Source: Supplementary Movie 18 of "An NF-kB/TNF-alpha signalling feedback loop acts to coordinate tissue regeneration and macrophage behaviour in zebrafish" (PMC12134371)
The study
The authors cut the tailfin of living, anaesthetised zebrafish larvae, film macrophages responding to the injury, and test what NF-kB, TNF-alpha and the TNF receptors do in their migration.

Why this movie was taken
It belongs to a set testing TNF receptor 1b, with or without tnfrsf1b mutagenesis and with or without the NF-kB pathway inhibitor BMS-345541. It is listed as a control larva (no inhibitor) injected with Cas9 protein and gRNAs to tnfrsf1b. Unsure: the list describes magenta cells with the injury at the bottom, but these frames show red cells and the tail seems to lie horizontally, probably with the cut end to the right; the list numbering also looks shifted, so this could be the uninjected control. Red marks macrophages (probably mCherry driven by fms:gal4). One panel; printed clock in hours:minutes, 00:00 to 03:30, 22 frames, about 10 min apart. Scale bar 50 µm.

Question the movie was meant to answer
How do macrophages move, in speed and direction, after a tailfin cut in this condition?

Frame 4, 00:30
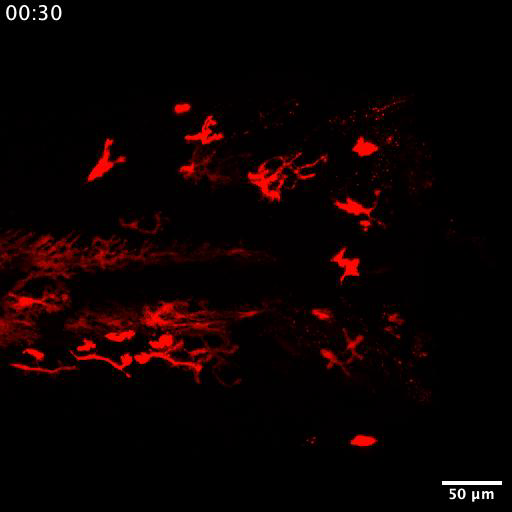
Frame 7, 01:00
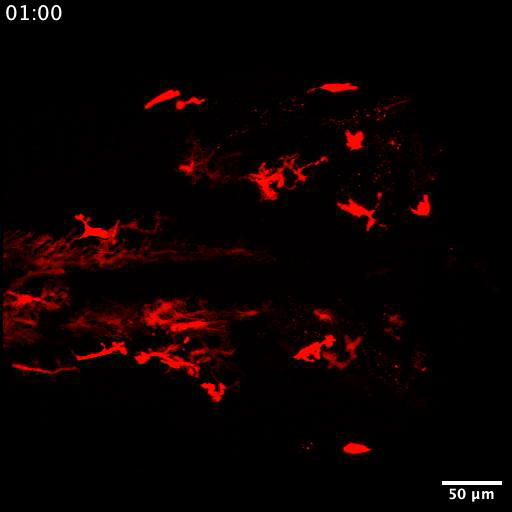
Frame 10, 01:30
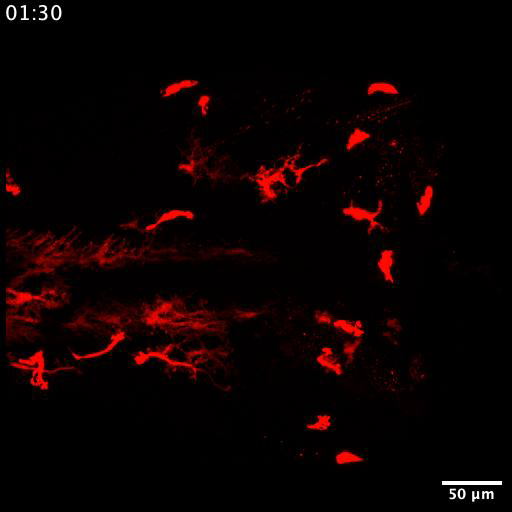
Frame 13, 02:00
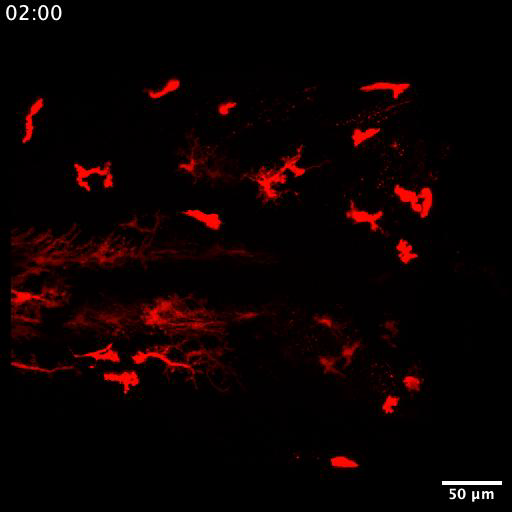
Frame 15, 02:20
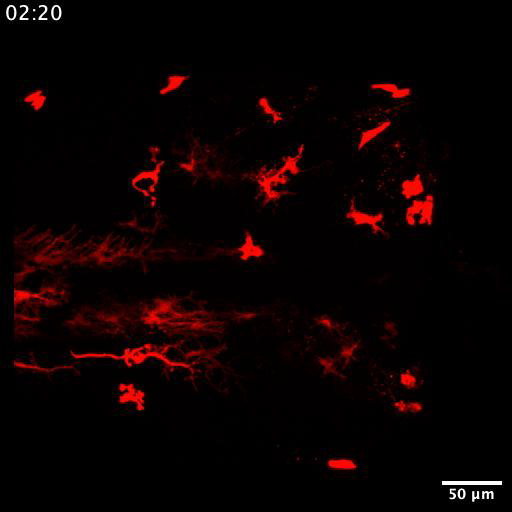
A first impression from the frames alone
One macrophage keeps an end at the same spot for about three hours while repeatedly casting an arm to the same neighbour. Frames: from about 00:30 to 02:20 the thin trunkward end of a ventral macrophage returns to or stays within roughly 5-10 µm of one point, while its bulk swings toward the branched cell (contact or near contact around 00:20-00:40, 01:40 and 02:20) and draws back each time. From 02:30 it pivots to an oblique posture with one end still close to that point. Other macrophages pass it toward the cut. The notes describe single stretches, not this movie-long tethering. Inference: an anchored sentinel near a wound, held by adhesion to a nerve, vessel or stationary cell and ignoring the recruitment cue. The cell's identity across 10-minute gaps is not certain.

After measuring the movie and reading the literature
Macrophage near a fin wound seems tied down
In one cut zebrafish tail fin, what looks like a single macrophage keeps one end at the same spot for over three hours while the rest of it stretches and retracts, although images ten minutes apart cannot prove it is the same cell throughout.

What cannot be settled comes first. This is one cell-like object in one movie, with ten minutes between frames and no marker for matrix, nerve or vessel. Identity and the nature of the anchor could not be tested.

Most macrophages in this cut fin wander and move on. One in the ventral fin seems not to. From ten minutes into the movie its trunkward end is a short bent foot at one place. Along one image row the foot varies by 0.3 µm (SD) in 14 of 15 frames, 13 of them free of a neighbouring cell; in frame 8 it is undetectable. A nearby reference process hardly moves sideways, so drift is not the cause. The rest of the object reaches 27-49 µm from the foot in those frames and draws back.

The claim of repeated casting to one neighbour is weaker. The object joins the branched cell in 4 of 15 frames, but another macrophage confuses two of them, and in 4 of 15 the arm points toward the body axis instead. Contact in a projection may also be only overlap.

In frames 17-19 the cell lies along an oblique line at about 60 degrees that passes through the earlier foot. Fits in frames 21 and 22 do not agree, probably because side arms fall in the fitted rows. Fin-fold streaks might explain the line, but only 3 of 9 ventral boxes in other movies come near its angle, and streaks in S17 are nearly horizontal. An actinotrichium is therefore only one possibility.

Two rivals remain. Successive macrophages may share a favoured spot, helped by the overlap in frame 12. Or the foot may be a separate dim process: in frame 13 it detaches from the body at one threshold and joins at a slightly lower one. Against this, its brightness swings widely and the body later lies along its line.

None of five other movies showed a clear repeat, but they were judged on sampled frames, and the screen's hits were not all inspected. An uninjured fin holds a cross-shaped cell that stays for over four hours with changing arms, so staying put is not special to injury.

The paper's Fig. 7 and the supplementary table for this experiment report speed and directionality, not this behaviour. Sessile but protrusive macrophages, and still bodies with long protrusions near wounds, are known in mouse. What is left as new is one end held while the rest moves, seen once. "Sentinel" and "ignoring the cue" are guesses.

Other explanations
1. Different macrophages successively use one preferred spot (0.2). For: 10-minute gaps, overlap in f12, passers-by. Against: the foot is at the same pixels before and after, and the passing cell separates in f13-16.

2. The foot is a separate dim stationary cell or process (0.18). For: dimmer than the arm in f11-13, detached at threshold 90 in f13, and the neighbouring process is stationary. Against: its brightness swings strongly and the bright body later lies along the same line; the lower line is dark before f16.

3. Drift, projection or compression artefact (0.04). Against: nearby reference moves under 1 px in x and other cells move freely. Projection could still fake contact with the branched cell.

4. Nerve or vessel as the fixed element rather than actinotrichia: cannot be separated without markers.

5. Effect of tnfrsf1b loss: not testable with one cell and uncertain labels.

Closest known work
PMC8963880 (opened in passages) is the nearest: in wounded mouse skin most macrophage bodies stayed immotile over 90-120 min while long protrusions formed toward the lesion, and "sessile, but protrusive" macrophages are named as a surveillance mode. Same: a staying macrophage with long protrusions near a wound. Left as new: in one zebrafish fin, one end is fixed while the rest moves for over 3 h.

PMC6413720 (opened in passages): larval zebrafish tail-fin cut; peripheral and CHT macrophages differ in speed and recruitment; no tethering in passages read.

PMC8115330 (opened in passages): zebrafish macrophages switch among round, amoeboid, star-like and elongated shapes; no fixed end in passages read.

Abstract only: PMC5805328, fin-fold mesenchyme migrating along actinotrichia; PMC12516128, zebrafish Langerhans cell dendrites; PMC7479939, macrophage-guided airinemes.

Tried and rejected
Drift and stretch against two local references: cannot explain the fixed end. A standing labelled process along the whole line: rejected for the lower part, not for the upper foot. Orientation match to fin-fold streaks: 3 of 9 boxes, so it does not establish the substrate. Line fits: 3 of 5 agree. Automated screen: recovers the anchor but its other hits were not resolved. High-stretch images for an oblique fibre: uninformative because of compression. Matching this movie to Fig. 7: no match.

